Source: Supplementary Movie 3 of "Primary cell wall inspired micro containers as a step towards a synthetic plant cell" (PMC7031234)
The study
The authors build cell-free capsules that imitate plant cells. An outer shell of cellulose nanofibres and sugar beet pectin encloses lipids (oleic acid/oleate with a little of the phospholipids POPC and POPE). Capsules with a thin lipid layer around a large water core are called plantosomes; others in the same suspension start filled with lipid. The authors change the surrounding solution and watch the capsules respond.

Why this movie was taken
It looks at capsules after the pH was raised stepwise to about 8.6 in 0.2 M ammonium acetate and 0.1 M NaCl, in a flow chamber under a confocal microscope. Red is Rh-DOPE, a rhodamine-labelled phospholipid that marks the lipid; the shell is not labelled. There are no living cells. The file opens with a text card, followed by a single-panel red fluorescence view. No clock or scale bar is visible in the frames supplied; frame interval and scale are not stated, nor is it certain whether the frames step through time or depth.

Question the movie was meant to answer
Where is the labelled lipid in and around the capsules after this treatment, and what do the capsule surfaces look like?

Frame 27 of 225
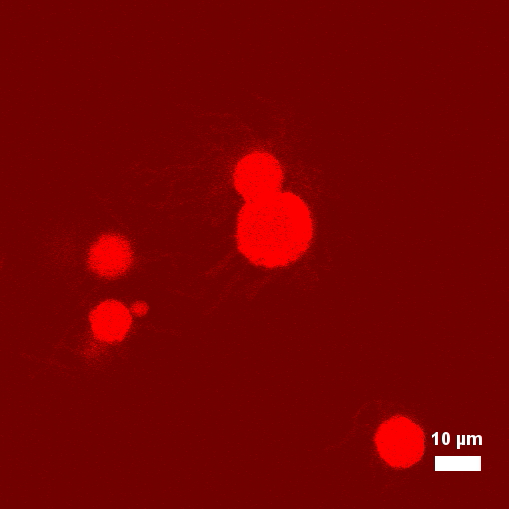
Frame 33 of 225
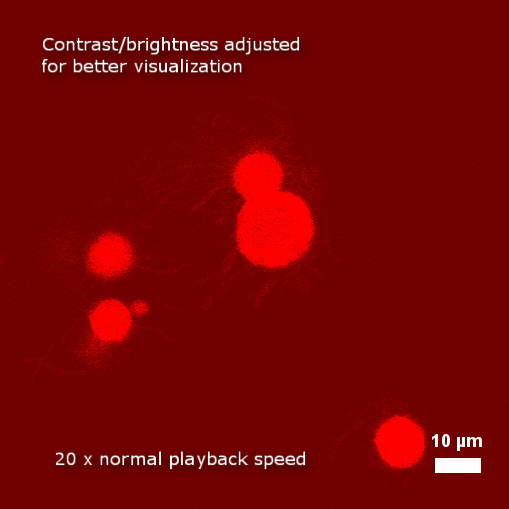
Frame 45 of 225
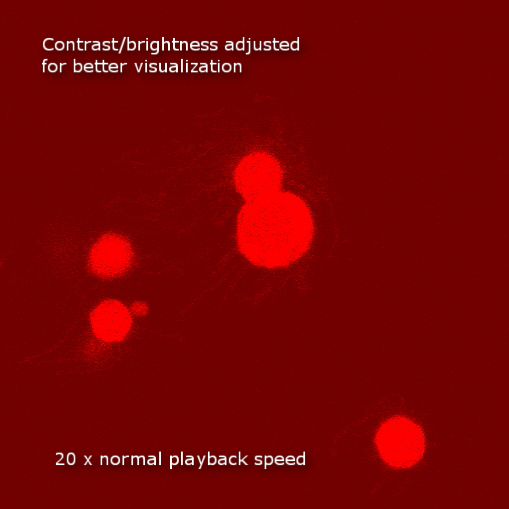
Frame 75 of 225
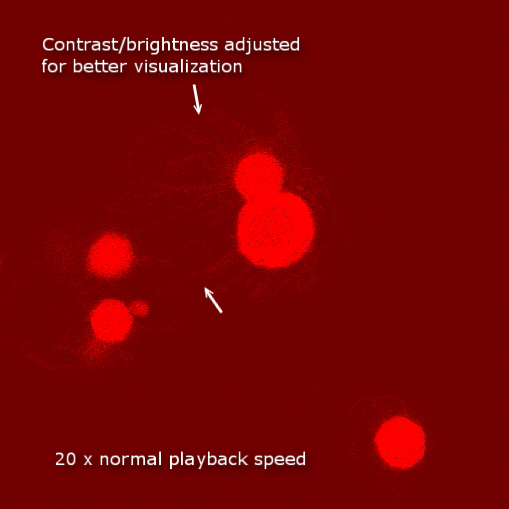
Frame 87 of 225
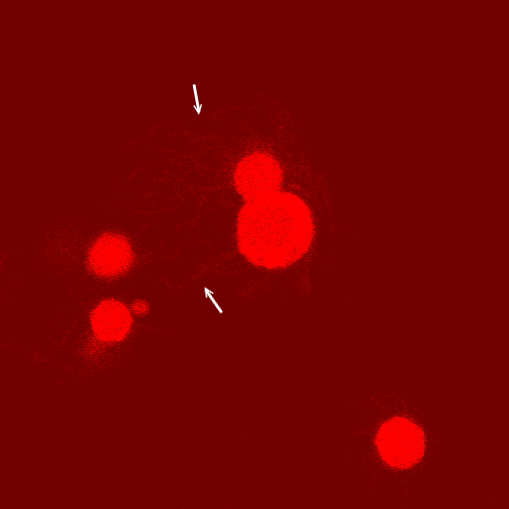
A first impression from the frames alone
Bodies of similar size carry very different numbers of lipid threads. Seen: the smaller lobe and the isolated capsule are both about 11 µm across and share the same solution, yet the lobe sits in a dense fan of threads while the isolated capsule shows only a few, mainly at two sites. The plain neighbour also shows few. Inference: pH and lipid volume alone do not set tube number. Shell coverage, defects or pore number might do so, or the lobe may be lipid that has escaped its shell and can sprout freely. Some of the lobe's threads may belong to the large body, and one optical section undercounts threads.

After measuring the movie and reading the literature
Matched capsules show unequal lipid tube fans
In one optical section, one of two artificial plant-cell capsules that started and ended at about the same size carries a far longer and fuller fan of lipid tubes, but whether it has more tube roots is not shown.

Two tests that this claim needs cannot be run: counting tube roots in depth, and comparing the walls of the same capsules. One test that could be run came out partly against it. In the quadrant of the lobe that faces away from every other body, crossings 2 µm from the surface are no more numerous than in the isolated capsule's best quadrant (2.56 against 2.75; lobe higher in 9, lower in 12 of 32 images). A different number of threads at the root is therefore not shown, although blur near the lobe may hide some.

What is seen is a longer, fuller fan. At 5 µm the far half of the lobe beats the best half of the isolated capsule in 31 of 32 images with one tie, and at 7 µm in 32 of 32; the outward quadrant alone agrees in 26 and 28 of 32. Median reach is 12 against 8 µm. Rings in empty field give no crossings. These images are repeated views of a single pair, so the sample is one pair of capsules.

The paper provides a control the first reader lacked. Fig. 5i/j and Supplementary Fig. 8g-j have the same layout as this movie; the captions do not say so, and the match is mine. Before the pH rise the lobe is a separate, filled capsule of about 6.0 µm beside a hollow plantosome, and the isolated one is filled and about 6.3 µm. Both end near 11 µm. This makes escaped lipid very unlikely, in line with burst capsules and shell-free lipid forming only spheres. It also supports the reader's point that matched fill and swelling need not give matched tube fans.

The cause is untested. Uneven exits in the wall fit the authors' hypothesis, but the one dried wall shown has dense, fairly even small pores. Contact with the plantosome might matter, though free capsules in Fig. 6a have dense fans. The two bodies are cut at different heights: edge width rises from 1.36 to 2.67 µm for the lobe and stays near 0.72 to 1.00 µm for the other. Counts do not follow that fade and survive equal blurring, but another depth could still change them. Some junction threads belong to the large body.

The paper already reports variation: about 80% of intact capsules bear tubes, and initially filled ones bear more. What remains is one matched filled pair with unequal fans, a modest addition. No searched paper described it.

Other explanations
1. Same roots, longer tubes: supported by the equal 2 µm quadrant count and by reach; against, the 3 µm half-rim excess (27 of 32). About 0.45; not separable from undercounting near the blurred lobe.
2. Escaped lipid without a shell: about 0.03. The lobe is separate and filled before expansion; burst capsules release smooth spheres with no tubes and shell-free lipid makes spheres.
3. Lobe threads rooted in the large body: surely some near the junction. The outer excess persists in the quadrant facing away. About 0.15 as main cause.
4. Plane and focus: edge width 1.36 to 2.67 µm for the lobe, 0.72 to 1.00 for the isolated capsule, so they are cut at different heights. Against: counts do not follow the fade and survive equal blurring, but blurring is no substitute for another depth. About 0.2.
5. Contact with, or lipid from, the plantosome: possible, about 0.15. Contact is not required for dense fans: two fully visible free-standing capsules in Fig. 6a have them.
6. Filled versus water-cored start, the paper's own factor: cannot explain this pair, both filled.
7. Noise, saturation, frame repeats: rejected for the outer counts.
Likelihoods overlap and need not sum to one.

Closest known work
PMC7031234 (opened) is nearest: same movie and system. It reports presence or absence, more tubes from initially filled capsules, and the wall-hole idea. Left as new: one matched pair of filled capsules whose fans differ in extent.
PMC13250591 (opened by keyword): pectin-cellulose capsules, wall mechanics; polymer distribution described as more homogeneous than in native walls; no tubes found in the passages.
PMC10859933 (opened by keyword): osmotic reshaping of giant vesicles; no wall.
PMC4823757 and PMC11638963 (listings only): vesicle-size dependence of nanotubes in cells; budding division of protocells.
The source's refs 28, 31 and 32 (thread-like oleate vesicles, crowded vesicles making tubes) were not opened; known only as the source describes them.

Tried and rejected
Rejected: escaped lipid (Fig. 5i, Supplementary Fig. 8g-j), noise (empty rings zero), threshold choice (three levels), and my chosen angle on the isolated capsule (its best half or quadrant still loses at 5-7 µm). Withdrawn from my first draft: a firm twofold difference at the surface and 'two to ten times more tubes', because the outward quadrant at 2 µm shows none; also the lobe reach of 19-21.5 µm, since other bodies lie within that range. Not possible: root tracing, depth counts, wall comparison, replication in other movies.

